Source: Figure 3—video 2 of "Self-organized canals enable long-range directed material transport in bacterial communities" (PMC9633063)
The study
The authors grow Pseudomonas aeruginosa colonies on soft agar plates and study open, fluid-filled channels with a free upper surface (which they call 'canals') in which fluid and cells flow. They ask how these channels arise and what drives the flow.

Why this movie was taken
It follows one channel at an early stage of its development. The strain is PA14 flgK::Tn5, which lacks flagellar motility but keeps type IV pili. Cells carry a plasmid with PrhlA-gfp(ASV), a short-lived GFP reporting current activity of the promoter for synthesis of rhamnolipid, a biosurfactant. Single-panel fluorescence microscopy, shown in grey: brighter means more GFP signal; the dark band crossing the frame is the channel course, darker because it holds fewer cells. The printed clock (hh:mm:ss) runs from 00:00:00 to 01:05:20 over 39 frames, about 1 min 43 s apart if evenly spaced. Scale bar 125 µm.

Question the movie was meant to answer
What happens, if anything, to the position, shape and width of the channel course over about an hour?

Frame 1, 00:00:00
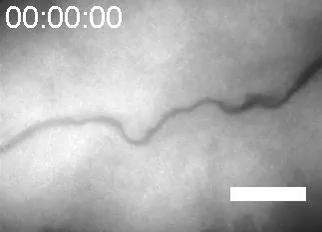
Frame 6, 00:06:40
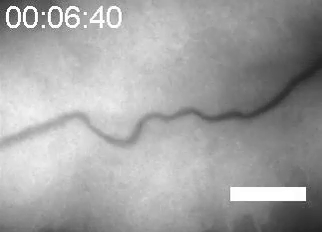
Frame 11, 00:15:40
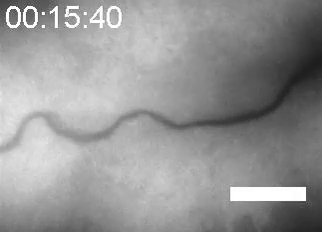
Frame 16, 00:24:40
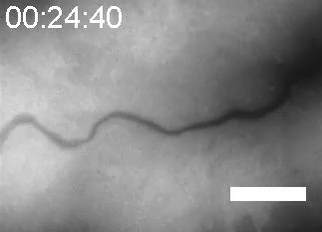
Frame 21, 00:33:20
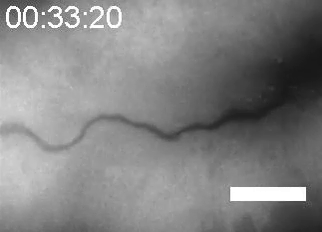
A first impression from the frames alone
A bacterial channel migrates like a river meander, in one net direction and at nearly constant width. Seen: the main crest travels about 250 µm toward the fainter end in 65 min while the course stays continuous and mostly 10–15 µm wide. Kinks disappear, bends steepen and new bends form. The bank fluorescence pattern does not travel with them, so this is not stage drift. Inference: bank opening and closing are coupled on opposite sides, as in erosion and deposition, and the shared direction implies polarity, probably flow toward the fainter end. These cells lack flagella, so they cannot swim to reshape the banks. The background does not say that an early channel behaves this way.

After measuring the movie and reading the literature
Bacterial channel bends travel, then freeze in place
In one colony of bacteria that cannot swim, the bends of a thin fluid channel moved about 250 µm in one direction within an hour while the channel kept its width, and the bends nearest its dark, widening end stopped first.

The decisive tests could not be run: flow was not imaged in this field, there are no tracers, and no second movie resolves bends well. What follows concerns one channel in one colony.

In that channel the bends travel. All four bends I tracked moved toward the fainter end, the main crest by 253 µm in 65 min. In the left reaches the course shifted that way in 35 of 35 overlapping intervals, at speeds falling from about 5 to 2 µm/min. The narrow reach kept a width of 9-15 µm, and the area that opened matched the area that filled, 27,689 against 27,500 µm². The observation is confirmed, with two amendments. Migration stops earlier toward the dark end: by 12-19 min there, by 30 min in mid-course, while the far bends still move at the end; one late bend beside the dark pool breaks this order. And the dark end itself widens several-fold.

One of my controls had to be corrected. A static pattern in the images had slowed my bank measurement. With it removed, the banks creep the same way at 0.15-0.47 µm/min, so the bends run roughly 5-20 times faster, not 10-50. Colony creep contributes but cannot carry the bends alone.

That the direction is downstream is inferred. The paper says canal flow goes on average to the edge, and in a movie with a visible tip the wide pool lies upstream of the thin course. There, a cleared front and a kink also move toward the tip, but I read this by eye and could not subtract colony advance. Bank creep fits drag by the flow or simple expansion; the stronger creep near the channel mostly vanished after correction. Translation explains only about half of the course change in two of three periods, bursts occur, and growth of bends with curvature is barely supported. Balanced opening and filling could be erosion and deposition, or a band of sheared colony fluid moving sideways. Pili are not excluded.

The authors describe an unstable course that widened and became fixed, as a sign of shear banding, and Figure 3C shows successive courses overlaid. Direction, speed, kept width and order of arrest are not described in the passages and figures I read. Their sentence fits the right part; the left was still narrow and moving. Rivers show the same balance. I score it a new case of a known kind, from a single field. Imaging flow and tracers in one bending canal, then stopping the flow, would decide it.

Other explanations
1. A shear band (zone of fast-sheared colony fluid) relocating, without erosion and deposition (the authors' reading). For: two flow-speed populations at uniform density (Fig 3A-B); bursts with smears. Against as a full account: it does not by itself choose a direction. It can coexist with downstream migration. About 30%.
2. Bends carried by colony creep or expansion. For: same direction, and banks are faster than I first measured. Against: median bank 5-20 times slower; right trough locked while left bends moved. As sole cause about 5%; it contributes some 6-20% of bend speed.
3. Jumps between alternative paths. For: frames 7-9, 28-30. Against: both left reaches shift left in 35 of 35 intervals. As main cause about 8%.
4. Pili-driven bank movement: the strain keeps pili; untested. About 5%.
5. Stage drift: parts of the course stay fixed while others move. Under 2%.

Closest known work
PMC9633063 (opened; nearest): the same movie, with unstable then fixed course taken as a mark of shear banding. New here: one direction for 4 of 4 bends, its speed, kept width with balanced opening and filling, and order of arrest.
PMC9629828 (opened): commentary; wild-type canals less stable; nothing on bends.
PMC12268263 (opened, passages): muddy river meanders; inner-bank deposition keeps pace with outer-bank erosion and preserves channel form. Same kinematic idea; no bacteria.
PMC5150243 (opened, passages): air meandering in a granular bed; the authors say its processes differ from river erosion and accumulation.
PMC10327653 (opened by word search, no match): surfactant flow in P. aeruginosa swarms.
PMC7490401, PMC9568850 (not opened, abstracts only): E. coli intra-colony channels; no migrating bends mentioned.
Nine searches found no bend migration in a bacterial channel; this covers titles and abstracts of open papers only.

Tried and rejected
My own '10-50 times slower banks': withdrawn after the static pattern was removed; now 5-20. Bank drag near the channel as evidence for flow direction: weakened by the same test. Curvature-driven bend growth: right sign, almost no added fit. Cumulative and direct phase correlation disagreed. Bank tracking in the second movie gave exact zeros although the edge advanced: discarded, and its centreline trace was too noisy. Main crest ran right at frames 26-27 because it is flat-topped. Course right of about x 270 px cannot be traced. Arrest order fails at x 240 px. Drift and duplicated frames rejected.

